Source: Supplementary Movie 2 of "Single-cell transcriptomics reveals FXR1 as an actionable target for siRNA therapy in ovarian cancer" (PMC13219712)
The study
The authors design siRNAs against FXR1, an RNA-binding protein gene often amplified in ovarian cancer, and compare native siRNA with a version carrying locked nucleic acid (LNA) modifications at the 3' ends, in cultured cells, 3D spheroids and mice.

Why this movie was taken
It belongs to the spheroid uptake test. Human ovarian cancer OVCAR8 cells expressing GFP (green, marks the tumour cells) were grown as a 3D spheroid in extracellular matrix and incubated with LNA-modified FXR1 siRNA labelled with Texas Red (red, marks the siRNA). A companion movie shows the native siRNA. This is a single merged two-colour view of one spheroid, 52 frames. No clock, scale bar or label is visible in the frames supplied, and the frame interval is not given. The paper does not say whether the frames are successive times or focal planes; this is unsure.

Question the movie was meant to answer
Is the labelled siRNA taken up by the tumour spheroid, and if so how much and where?

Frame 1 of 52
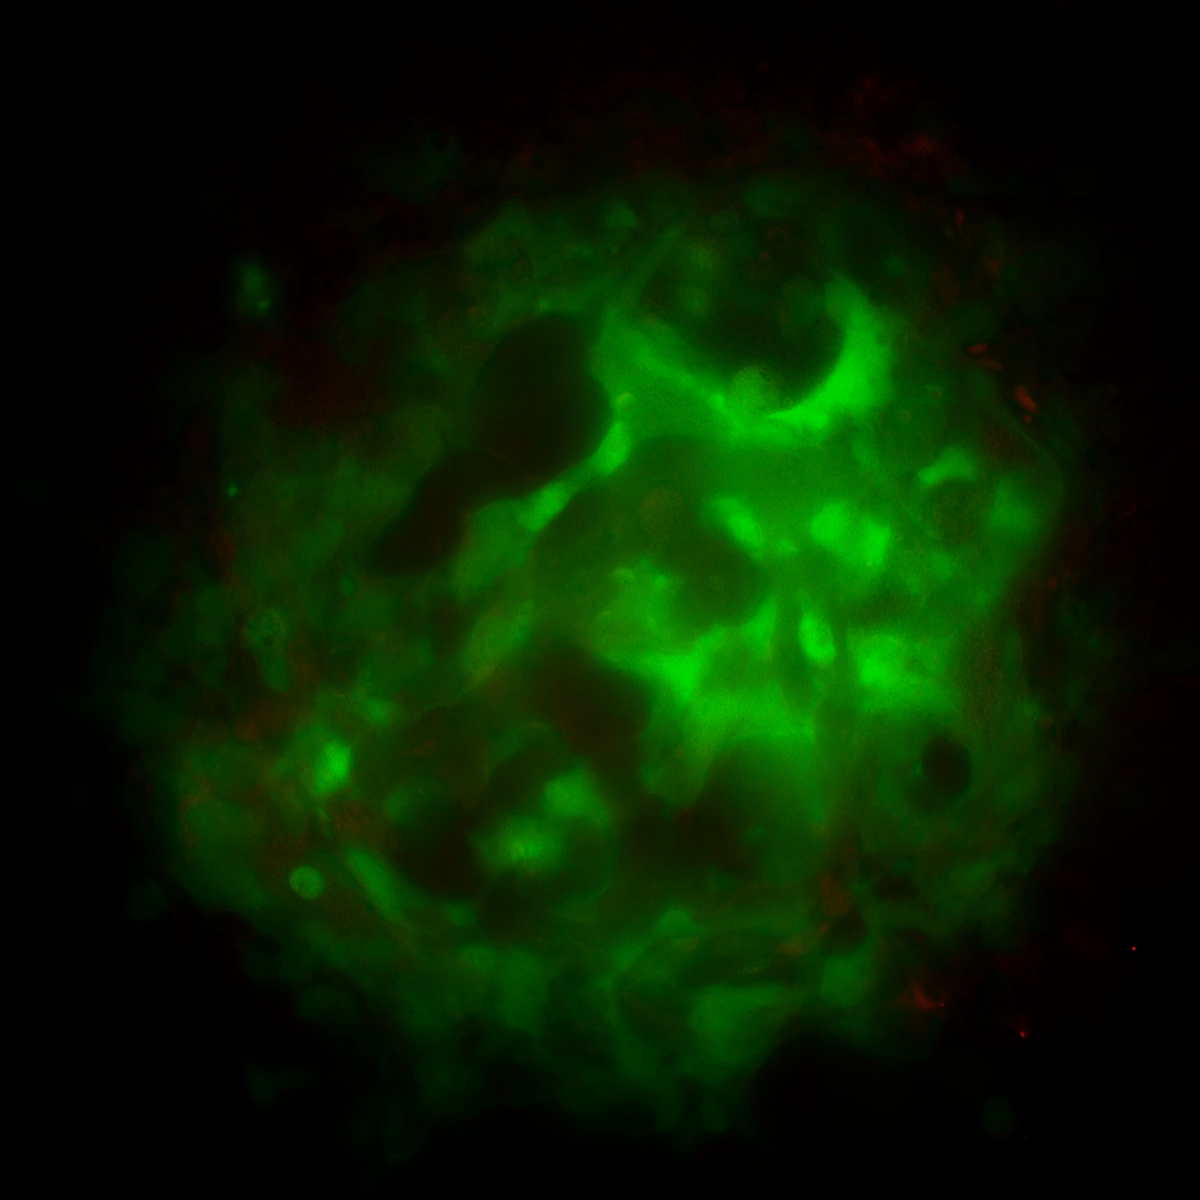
OVCAR8 ovarian cancer cells have built a multicellular spheroid in matrix, a tissue-like barrier that siRNA must cross before it can act. To silence FXR1, the duplex has to diffuse through matrix and between cells, enter them (typically by endocytosis), escape to the cytosol and load its guide strand into Argonaute, which then cleaves FXR1 mRNA. LNA sugars at the 3' ends are known to slow exonuclease attack, so more siRNA may survive the journey. The movie probes delivery: Texas Red reports where the label is, not whether the siRNA is intact, released or silencing.

Here the tumour cells are GFP-positive but uneven, with intensely bright cells and strands in the interior and dimmer cells toward the rim; expression, cell thickness and out-of-focus light could all contribute. They border several smooth-edged, GFP-poor spaces, probably fluid-filled cavities, though dead or GFP-negative regions are possible.

Texas Red is sparse: small patches and specks lie mostly along the rim and just outside it, with only a faint haze among some peripheral cells. At this time or focal plane, then, little siRNA is detectable inside the spheroid. The rim signal could be bound to matrix, debris or cell surfaces, so it does not yet establish uptake.

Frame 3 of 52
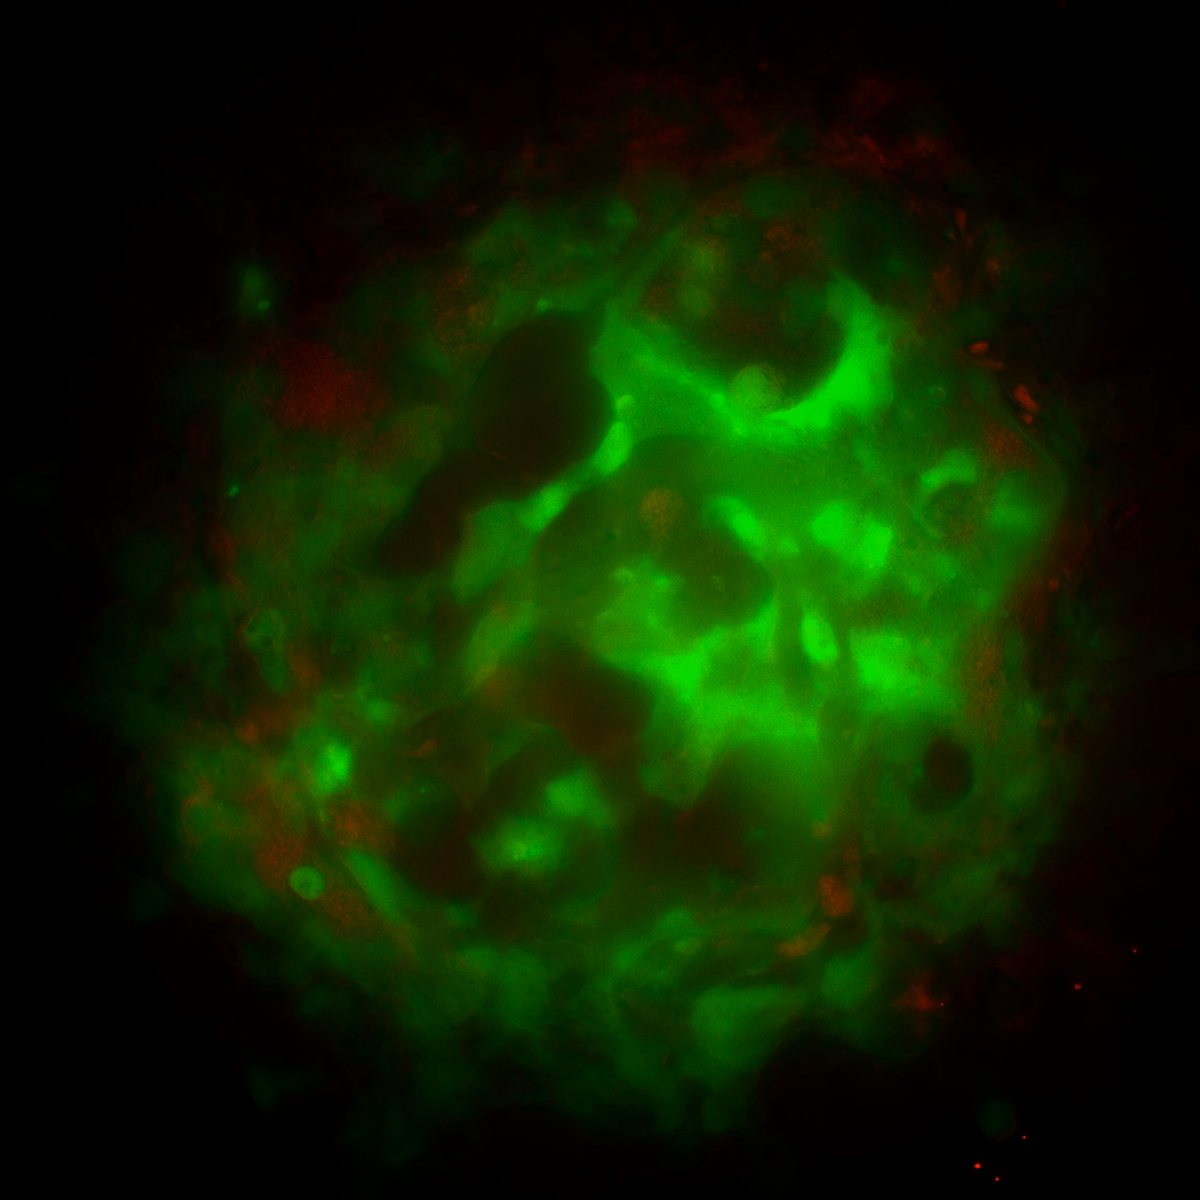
The spheroid is accumulating labelled siRNA. Texas Red rises steadily over these frames in cell-sized patches along the rim and in some deeper bodies, while the GFP-positive cells and the cavities they border keep the same outlines and focus. That stability favours successive times over a focal series, and it makes the first note's "focal plane" alternative less likely.

The gain is uneven. Clusters of peripheral cells and a diffuse patch near the edge brighten clearly, whereas the compact rim fragments change less, so a uniform rise in camera sensitivity is a poor explanation. Deeper in, a rounded, grainy body in a GFP-poor region becomes distinctly labelled, and one neighbouring cavity gains a faint haze. The siRNA is probably spreading between cells and binding to or entering some of them; endocytosis would fit, but surface binding or passive filling of dying, leaky cells could look the same. Specks outside the spheroid appear in new places, probably drifting siRNA aggregates. The most strongly GFP-positive interior shows little label, though its GFP could mask a weak signal.

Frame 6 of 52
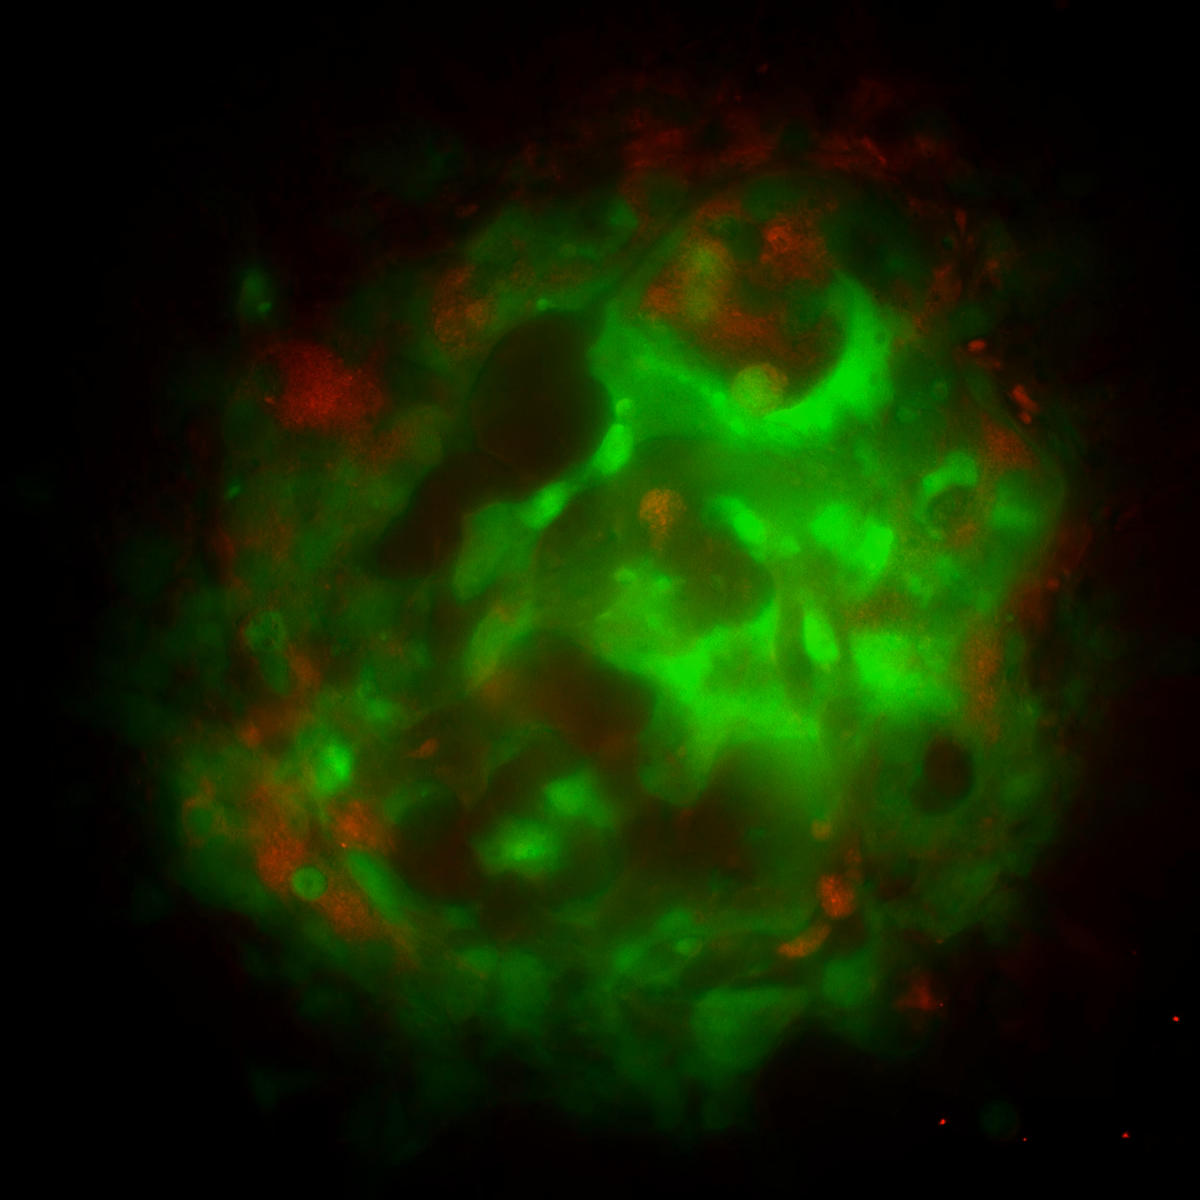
The spheroid keeps concentrating labelled siRNA, but in selected bodies rather than evenly. Texas Red climbs frame by frame, without a plateau, in the peripheral clusters, in the grainy body deeper in, and most strikingly in a group of granular, GFP-poor bodies cupped by a crescent of strongly GFP-positive cells. The large smooth-walled cavities stay nearly unlabelled. Material that ends up brighter than the fluid-like spaces around it must be binding or trapping the label, not merely being bathed in it.

Which cells do the trapping matters. The brightest GFP-positive cells still show little label, while most strong accumulators have weak GFP. That pattern would suit dying cells that have lost GFP and whose leaky membranes expose sticky contents, but living, low-expressing cells taking up siRNA by endocytosis could also look granular. One rounded GFP-positive body beside the crescent gains a modest, grainy signal, so label does reach GFP-positive material, though overlap in depth could mimic this. Entry into the cytosol remains unshown.

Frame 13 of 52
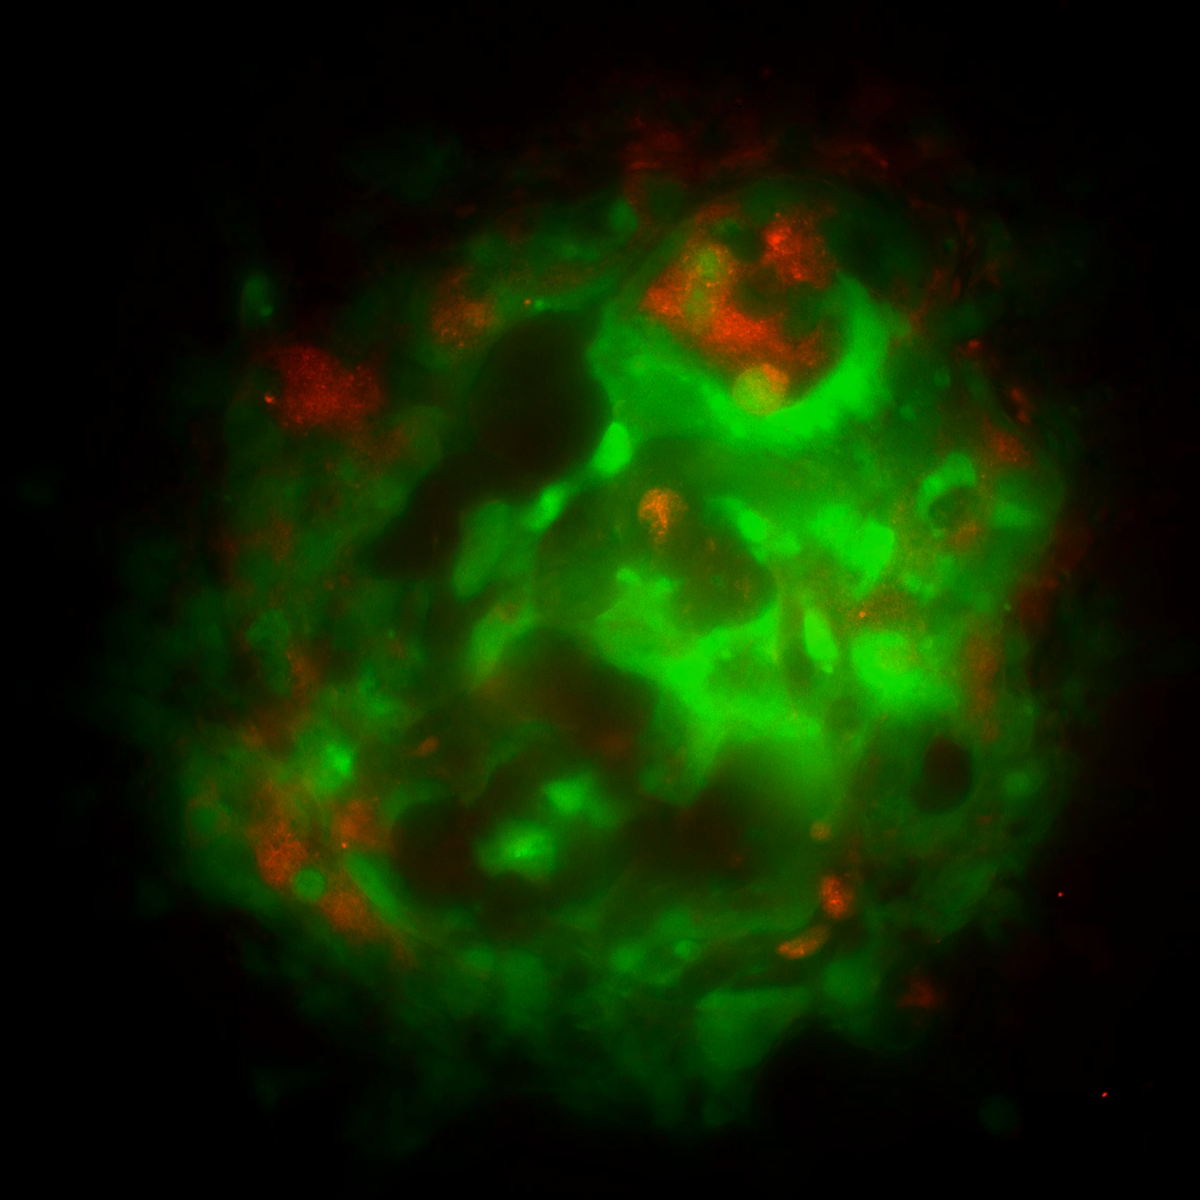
The spheroid's uptake is now diverging: one inner compartment keeps loading siRNA while the periphery has largely stopped gaining. Texas Red in the granular bodies cupped by the GFP-bright crescent rises by about 70% over the interval, and the rounded GFP-positive body beside them nearly doubles and becomes clearly grainier. The deeper grainy body gains about a third. The peripheral clusters climb until frame 9 and end where they began.

The accompanying loss of weak signal needs caution. Between frames 9 and 10 cavities, clusters and GFP-bright cells all dim together by a similar amount, which looks like a changed display level rather than siRNA leaving the fluid. Depletion of free siRNA is therefore not shown. The compact rim fragments fade more than that step explains, through release, bleaching or a small focus change. The inner gain is robust, because equally bright material at the periphery does not rise with it, so these bodies have binding or trapping capacity to spare.

Fine puncta now appear among some GFP-positive cells, as endosomes would, though surface-bound aggregates would look similar. The rounded body strengthens the case for uptake by tumour cells, but it could be dying. Most of the brightest GFP-positive cells still show little label.

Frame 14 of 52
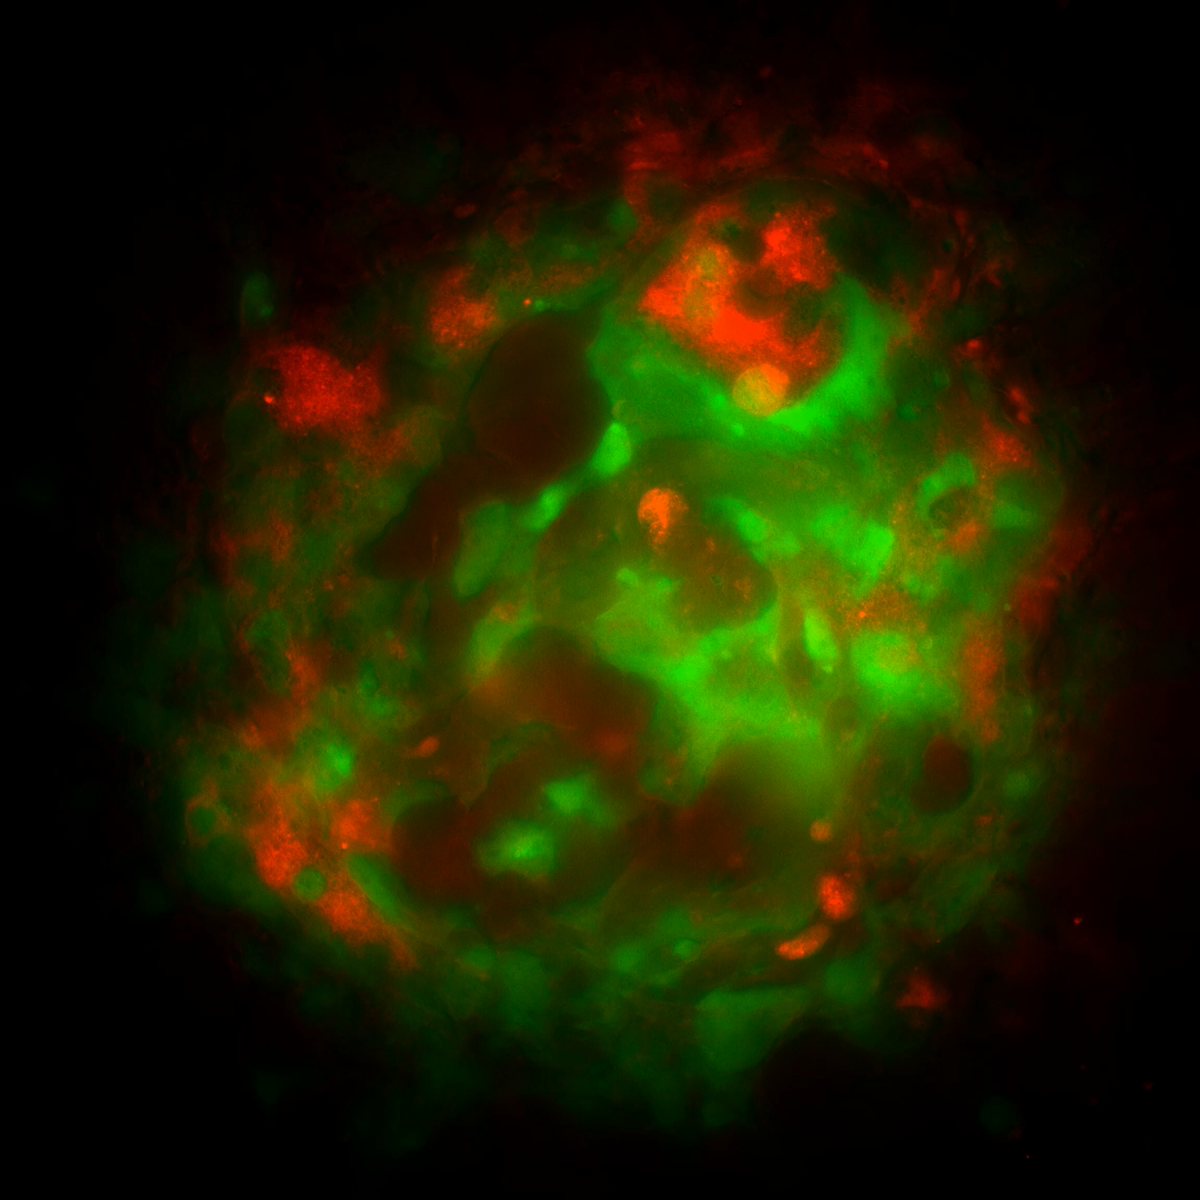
The spheroid did not visibly take up a new load of siRNA in this single step. Texas Red jumps almost everywhere at once, in the granular inner bodies, peripheral clusters, compact rim fragments and cavities, while cell outlines hold and GFP dims by about a tenth across the field. Equally bright material brightens by nearly the same amount at the rim and deep inside. Diffusion and endocytosis should reach the rim before the interior, so a changed exposure or display scaling is by far the likeliest cause.

The distribution still informs. The granular bodies and peripheral clusters remain the main accumulators, and the cells of the crescent remain poorly labelled. Puncta among some GFP-positive cells stand out more clearly, consistent with endosomes or surface aggregates. The cavities' faint haze, present before the jump, is now easier to see; it could be dissolved siRNA or out-of-focus light from labelled cells.

The strongest accumulators now reach the top of the display range, so further loading of their brightest parts would be hidden from here on.

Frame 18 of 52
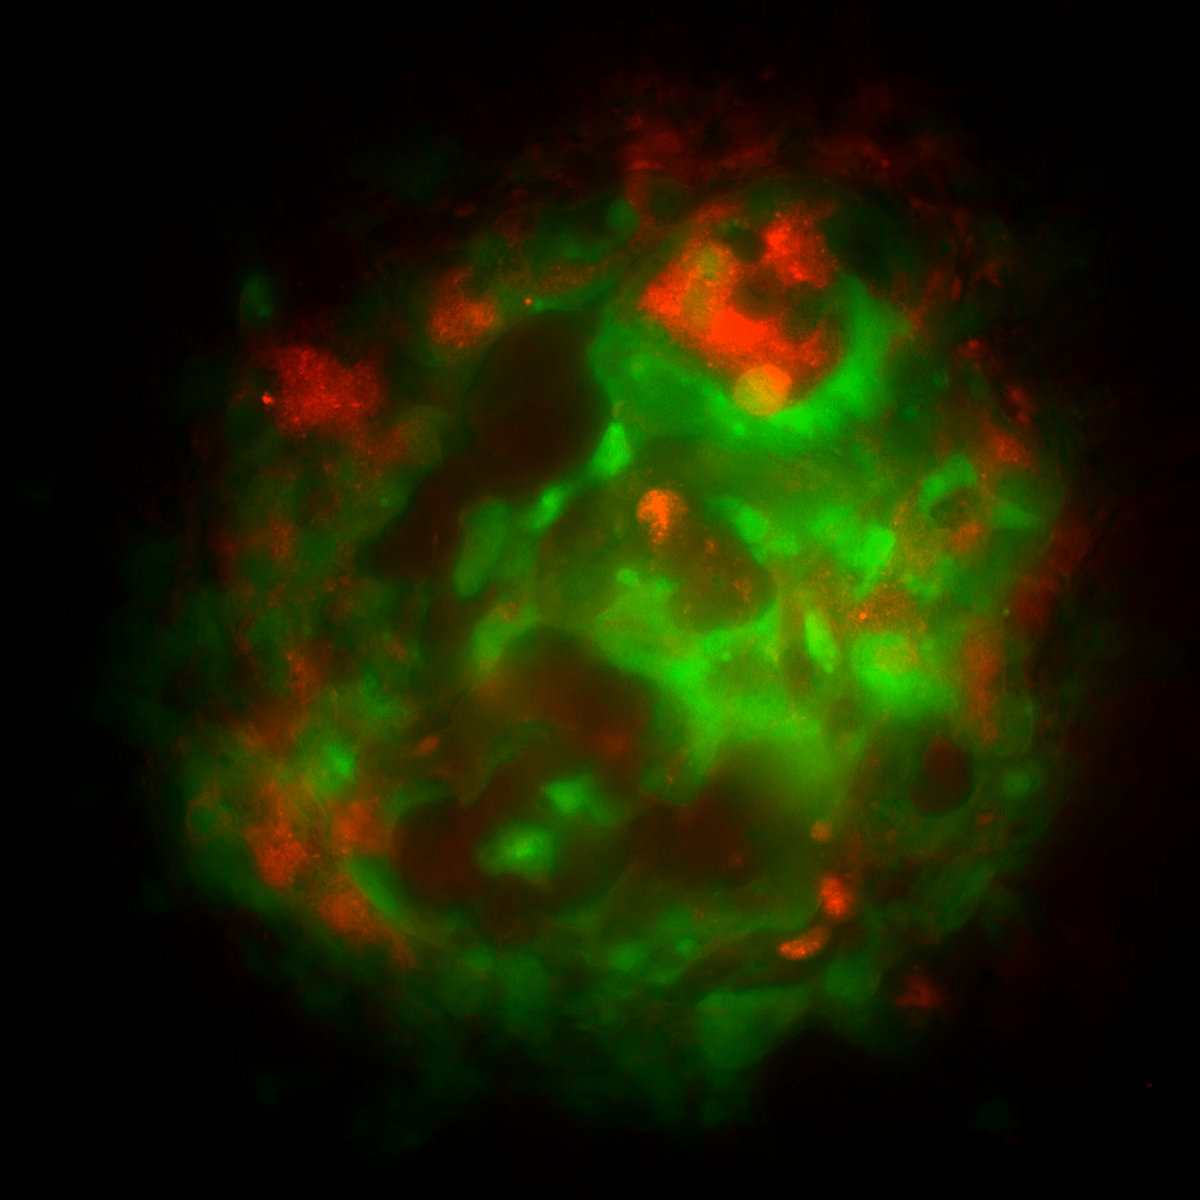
The spheroid now mostly retains the siRNA it has captured, with no clear new loading. The granular bodies inside the GFP-bright crescent, the rounded GFP-positive body beside them and the grainy body deeper in stay strongly labelled, as expected if the label is bound or trapped there. The lower-capacity sites fade gradually: Texas Red weakens in the outer rim, the cavity haze and especially the peripheral cluster farthest from the crescent. Loss of loosely held siRNA could explain this, but bleaching or a local focus change could too.

Within that fading cluster, a small round GFP-positive body that had little label of its own disappears in a single step after frame 14. It was probably a loose or rounded cell that moved away or left the focal plane; bursting is possible but not seen. The fine puncta among GFP-positive cells persist without clear spread, so they still cannot separate endosomes from surface aggregates, and most GFP-bright cells remain poorly labelled.

